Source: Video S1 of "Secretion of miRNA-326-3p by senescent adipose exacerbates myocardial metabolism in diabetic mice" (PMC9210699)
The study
The authors use mice made diabetic with streptozotocin to ask whether fat tissue communicates with the heart. They collect large extracellular vesicles (LEVs, about 100 nm to 1 µm) from epididymal fat and test what they do to cultured heart muscle cells.

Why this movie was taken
It accompanies the basic vesicle-tracking test. Neonatal mouse ventricular myocytes (NMVMs), isolated from one-day-old C57BL/6J pups, were incubated with LEVs labelled with the green membrane dye PKH67. For live imaging, the methods give 4 h with the LEVs, then 15 min of Hoechst 33342 (blue, DNA in nuclei), two washes and a change to fresh medium. Green reports the PKH67 dye; the cell outlines are not stained. Single fluorescence view, no panels. Whether the LEVs came from control or diabetic fat is not stated. Frame interval and total duration are not stated, and no clock is printed; a scale bar is at lower right, but its value is not legible.

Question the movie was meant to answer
Where is the green vesicle label relative to the heart muscle cells and their nuclei, and does it move or change during the recording?

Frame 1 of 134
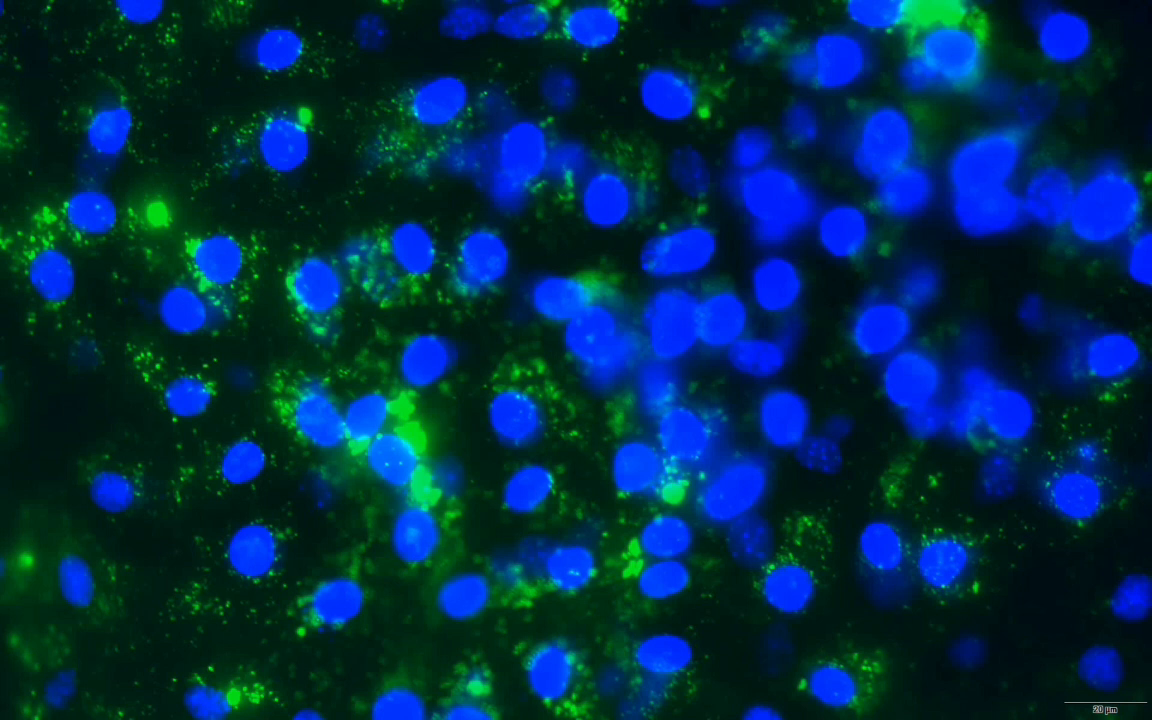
Neonatal ventricular myocytes in culture take up material from their surroundings by endocytosis, and here they have been offered large vesicles shed by fat tissue, a possible route for adipose signals to reach the heart. PKH67 inserts into lipid, so it reports vesicle membrane, but it can also reach cells on co-isolated lipoproteins or protein [PMC5699187], a real concern with fat tissue. Hoechst marks the DNA of every cell, including any fibroblasts carried over from the isolation. Live myocytes can also beat spontaneously, so the recording can test whether the label moves with the cells, travels within them or stays put.

After the 4 h loading, the cells already carry label. Fine PKH67 puncta are densest in a rim against the nuclei and thin out to about a third of that density beyond roughly 12 µm. About half the nuclei also have at least one bright spot over their interior; in this widefield view such spots could lie above or below the nucleus. Perinuclear clustering fits vesicles collected in endosomes or lysosomes, but in another study of cardiomyocytes dye from such preparations seemed confined to the cell membrane [PMC5699187], so surface-bound label cannot be excluded. Bright masses several micrometres across beside some nuclei are probably vesicle clumps or dye aggregates, since single LEVs are at most about 1 µm. Loading is uneven: the crowded group enlarged in the close-up shows few puncta. These cells may have received fewer vesicles, but several overlapping nuclei are out of focus, so dim puncta could be missed there.

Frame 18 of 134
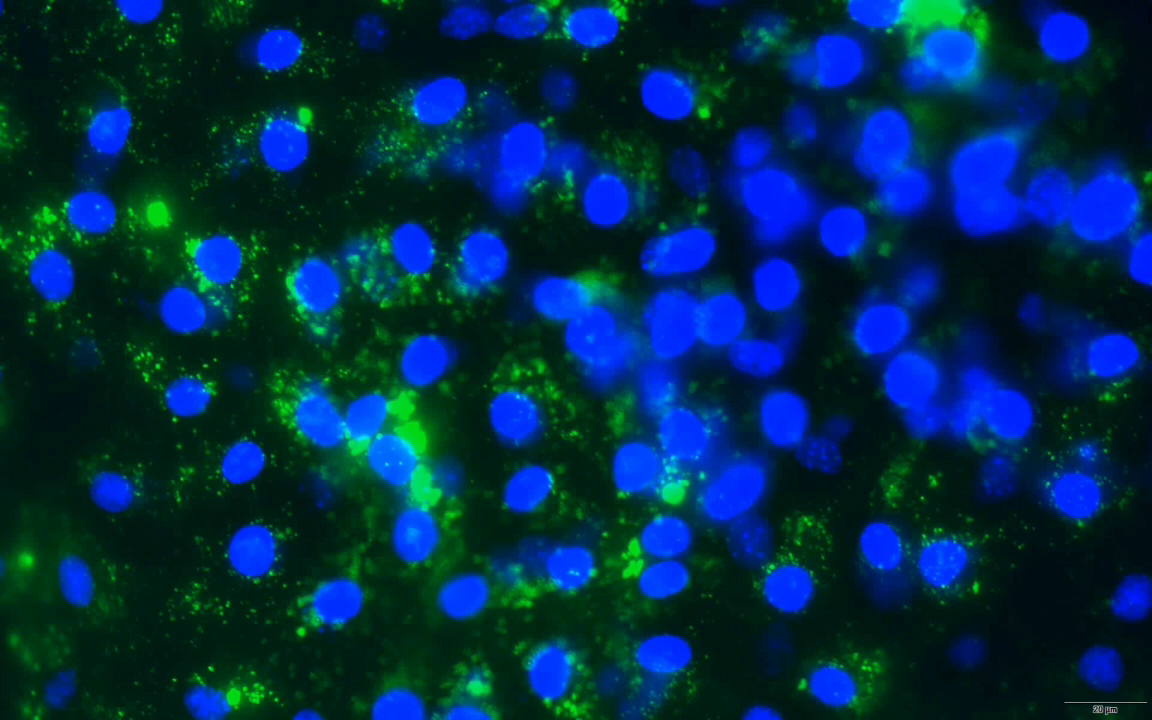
The recording gives no new view of the cells over this stretch: nuclei and PKH67 puncta keep their places to within about 0.02 µm. Living cells, whether beating or merely shuffling their endosomes, would not stay so exactly still through separate exposures, so a single recorded pair of images is almost certainly being held on screen.

The stillness therefore does not show that the myocytes have stopped beating, or that vesicles are parked in endosomes or lysosomes. Uptake, release and transport of label cannot be judged from it either, and because the real interval between exposures is unknown, no pause can be timed.

One refinement to the earlier note: the crowded region is not uniformly poor in label, since a few nuclei at its lower edge are surrounded by distinct puncta.

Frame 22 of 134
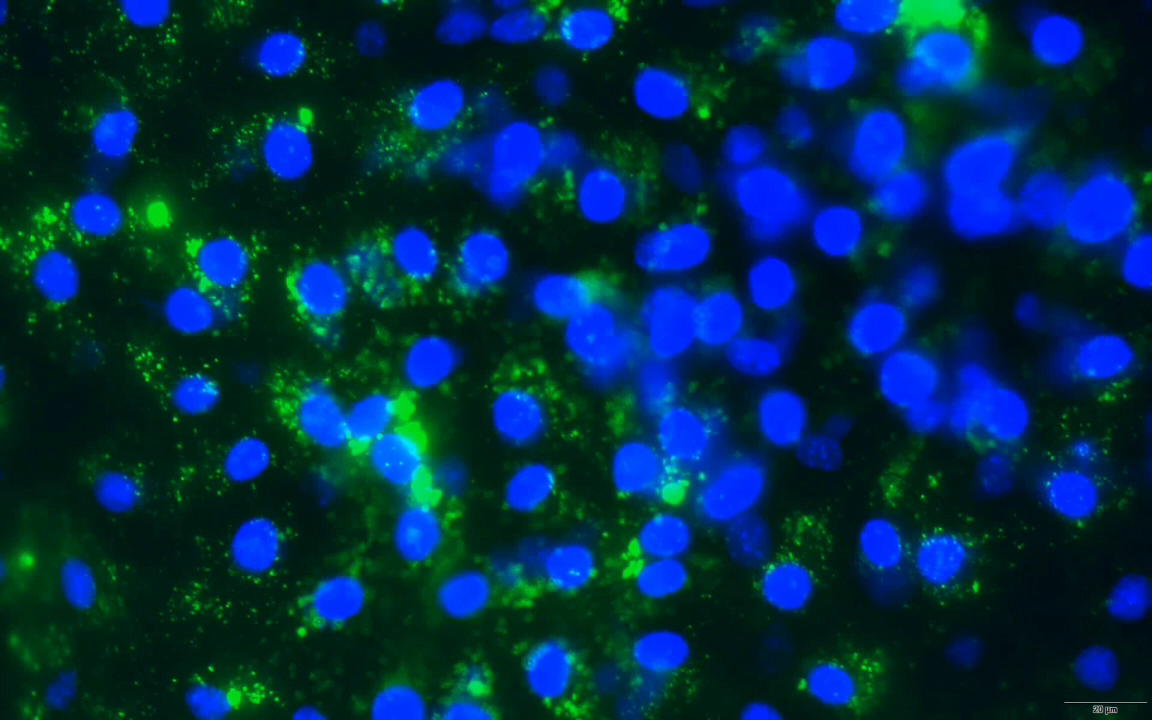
The heart muscle cells are probably contracting here: nuclei across the culture shift by roughly a micrometre or two, mostly inward toward the middle of the sheet. Nuclei on opposite sides move in opposing directions, and neighbours differ in distance and direction, so neither stage drift nor a simple change of magnification explains it. Coupled myocytes shortening together would drag their nuclei this way, though a beat would also need relaxation, not yet shown.

The PKH67 label barely follows, moving only about 0.1 µm. Puncta and large masses keep their places while nuclei slide past them, and one nucleus now overlaps spots that lay beside it. Vesicles inside or on a shortening cell should be carried along, so the label was probably exposed at a different moment from the nuclei, when the cells were near their starting length. Label stuck to the dish is less likely, given its perinuclear pattern.

The mismatch helps with one point: nearly all spots seen over nuclei stay with the label instead of moving with the nuclei. They are therefore vesicle dye, not bright patches of DNA, though whether they lie above, below or within the nucleus is not shown.

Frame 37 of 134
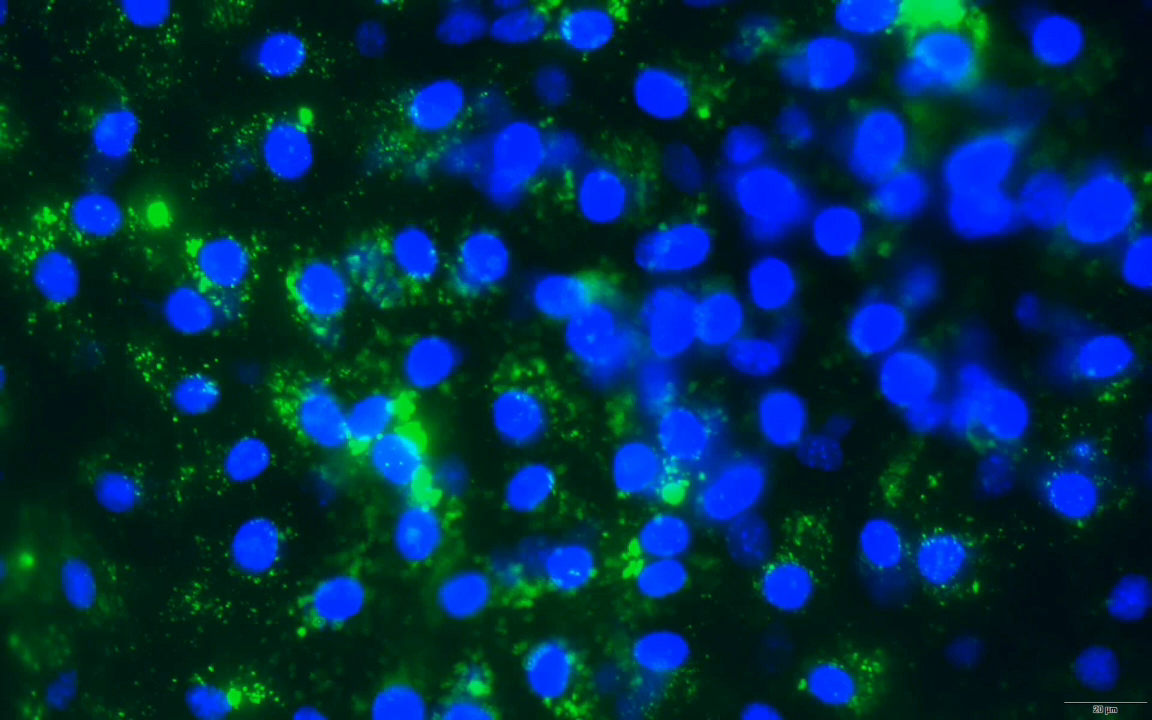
The myocytes give no new sample of their movement over this interval: nuclei hold their inward positions and the PKH67 puncta keep their places to within about 0.02 µm. As in the earlier still stretch, one recorded pair of images is almost certainly being held.

The absence of an outward return therefore does not count against contraction. A spontaneous beat in cultured neonatal myocytes normally relaxes within a fraction of a second, so the relaxation would have passed between exposures unseen. A beat remains the likeliest cause of the inward shift, though a lasting change in tension or shape is not excluded.

The offset between nuclei and label is frozen along with them. No transport, fusion, spread or entry into nuclei is visible, but a held image could not show any, so it cannot tell us whether the vesicles are internalised.

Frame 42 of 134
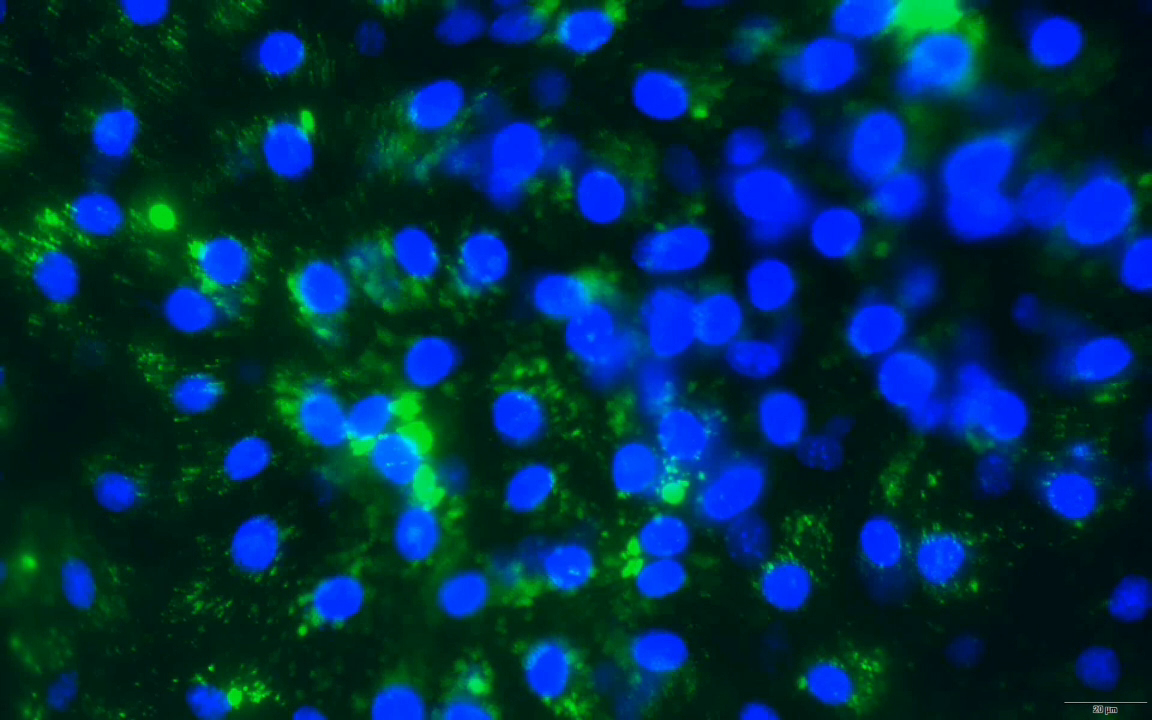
The myocyte sheet is most likely caught contracting, and this time the beat carries the vesicle label. Around many peripheral nuclei, most clearly on the left half of the sheet, PKH67 puncta that were round dots are now short streaks, as expected if the cells moved during the exposure. The streaks point roughly toward the middle of the sheet, where many puncta stay compact, and a large mass on the left has shifted inward by about a micrometre. Such converging movement fits coupled cells shortening together, not stage drift or vesicles travelling singly along microtubules.

Nuclei take only a small further step and stay crisp beside the streaks. They were already drawn inward in the preceding view while the label sat near its starting place, so the two dyes were probably exposed one after the other, each sampling a different phase of the beat. The label moves with the cells, so most of it is attached to them rather than to the dish, but surface binding and internalisation would look alike.

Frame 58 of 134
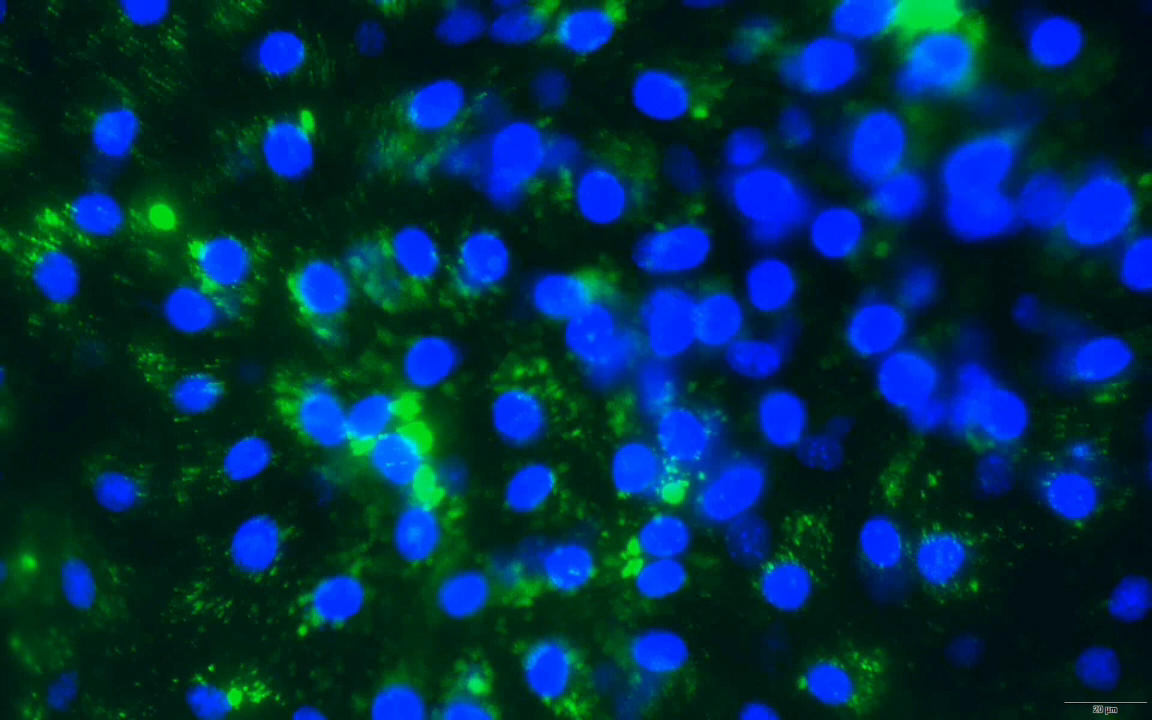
The myocytes show no new movement over this stretch: nuclei hold their spacing, and the PKH67 puncta around the peripheral nuclei remain exactly the same short streaks, with no relaxation, uptake, fusion or transport of label visible.

The unchanged streaks are informative. If they are motion blur from a beat, a series of fresh exposures should catch other phases and change their length or turn them back into dots. One PKH67 exposure is therefore being held across these frames, and the equally fixed nuclei are held with it. Both dyes were renewed together at the last change, so their unequal shifts come from being exposed at different moments of a beat, not from being renewed at separate times. Persistently elongated vesicle-bearing structures are less likely, since these puncta were round before.

The stretch gives no information on beat rate, and cannot show whether the vesicles lie in endosomes or lysosomes or on the cell surface.

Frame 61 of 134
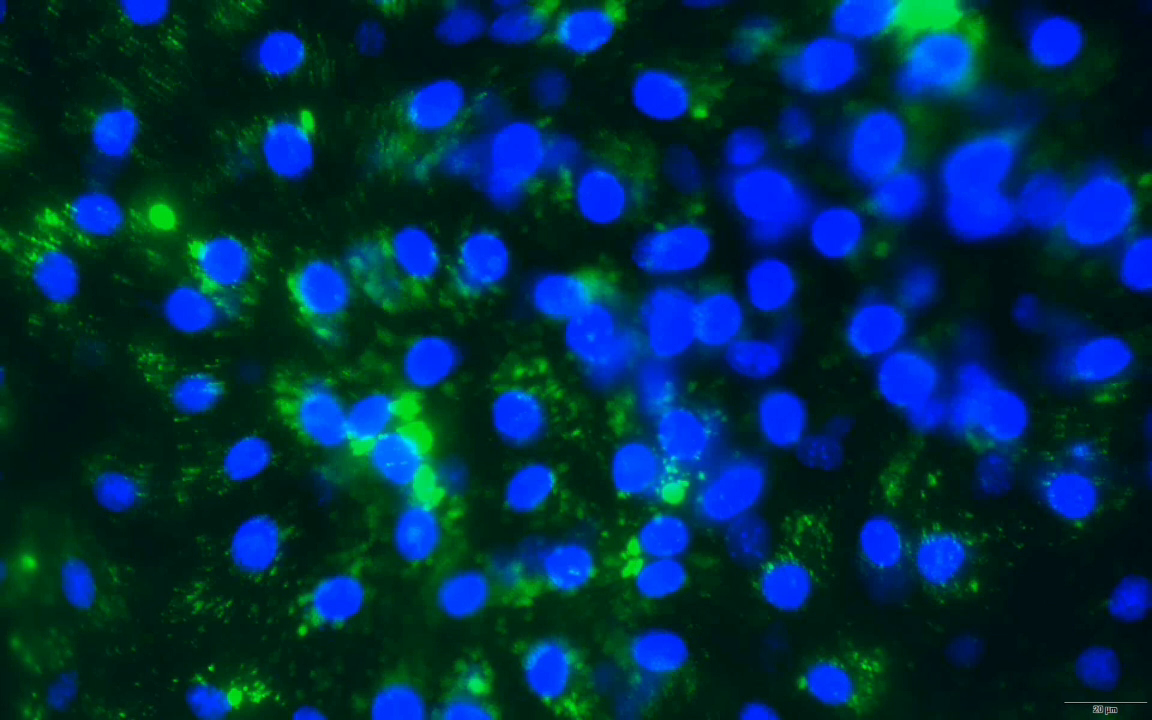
The myocytes and their vesicle label show no change over these few frames. In the crowded group, overlapping nuclei keep their spacing, and around the peripheral nuclei the PKH67 streaks keep their length and direction, so no new phase of a beat has been recorded. Vesicle uptake, fusion and transport toward or into nuclei are not visible either.

This is the same pair of exposures, still held, so it adds nothing about a pause between beats or about vesicle mobility. The label is still densest around the nuclei, which fits endosomal or lysosomal vesicles but still cannot separate them from vesicles bound to the cell surface.

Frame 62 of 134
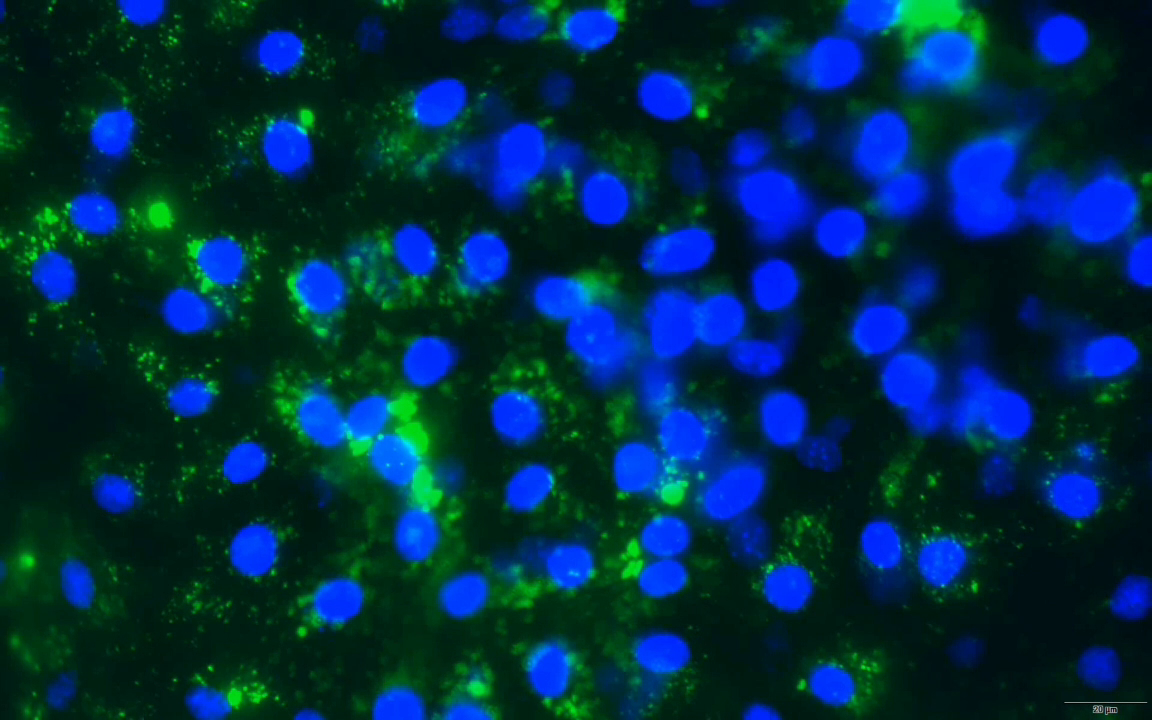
The myocyte sheet is now caught in a more relaxed state. Nuclei along the right and upper edges move back out by about one to two micrometres, those on the left by about half a micrometre, and those near the middle less. Neighbours differ, with some lower nuclei shifting clearly and others staying put, so this is not a magnification change. It supplies the outward return missing from the earlier views, supporting coupled cells lengthening after a beat, though this may be a later beat than the one that drew them in.

The PKH67 label goes with them: around the peripheral nuclei the streaks become compact dots, and the mass at the left moves outward by about half a micrometre, only part of its earlier inward shift. The streaks were therefore most likely motion blur. Nuclei and label changing together after a long still stretch shows that both exposures had been held.

The vesicles stay clustered around the same nuclei, with no visible transport or nuclear entry. They are carried by the cells, which surface-bound vesicles would be too.

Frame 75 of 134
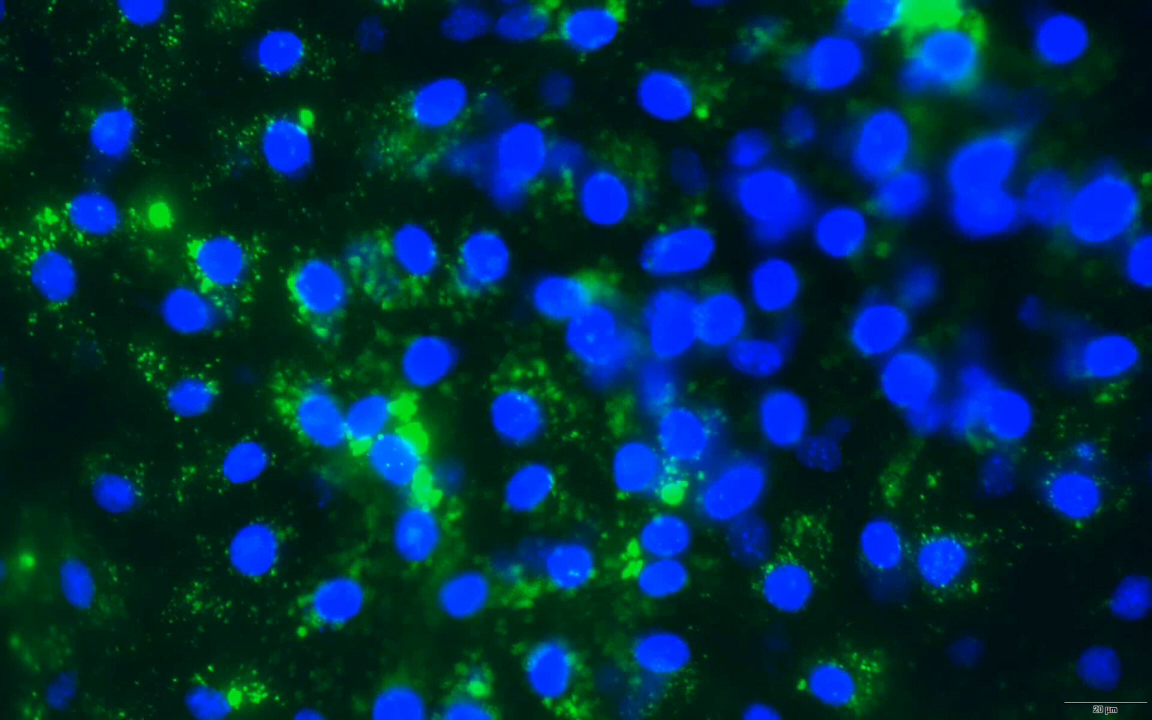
The myocytes hold the arrangement they reached at frame 62, with no new contraction recorded. Nuclei keep their spacing in both the crowded group and the sparser periphery, and the PKH67 puncta stay compact and round, all to within about 0.02 µm. This is again one pair of exposures held on screen, so it gives no beat rate, does not show a pause and cannot show that the vesicles are immobile.

With the label sharp again, its distribution matches that before the streaking: puncta surround the same nuclei, large masses sit beside the same cells, and about nine in ten bright puncta are still found within a micrometre of their first position. Shortening and relaxation have thus not visibly shaken the vesicle material loose or redistributed it. That fits vesicles held in endosomes or lysosomes, though firm binding to the cell surface would also survive a beat.

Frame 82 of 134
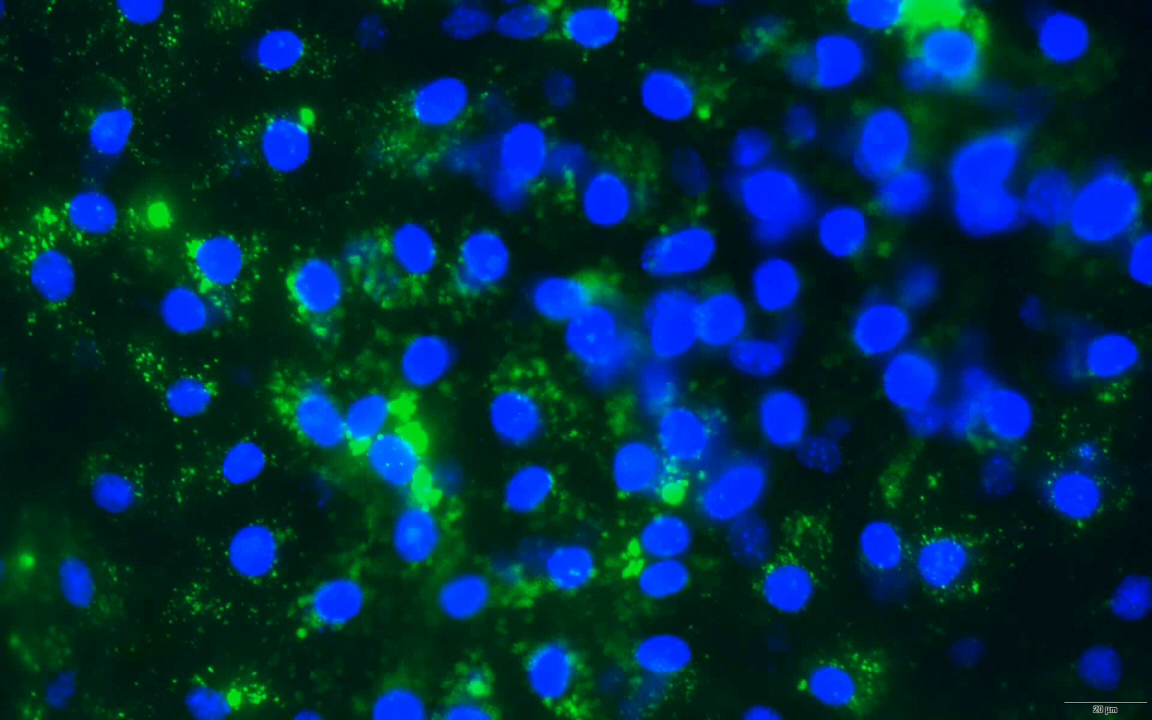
The myocyte sheet is sampled in a still longer state: at the end of this interval, after an unchanged held view, nuclei on the left and upper edges and at the upper right step outward by roughly half a micrometre. The large overlapping nuclei of the crowded group take the same step, while several lower-right nuclei hardly move, so a simple change of focus or magnification does not explain it. The nuclei now lie within about 0.1 µm of where they began, so a full cycle of shortening and lengthening has been sampled, though possibly from different beats. The arrangement at frame 75 was therefore not the fully lengthened state.

The PKH67 label steps outward too, by about a quarter of a micrometre: the large mass on the left and a bright mass near the upper edge on the right move away from each other, and the puncta stay compact. The label moves less than the nuclei, as expected if the two dyes catch slightly different phases. Label and nuclei moving the same way supports vesicle material carried by the cells. The small change in spacing between nuclei and puncta is not evidence of vesicle transport, and no new uptake or nuclear entry is visible.

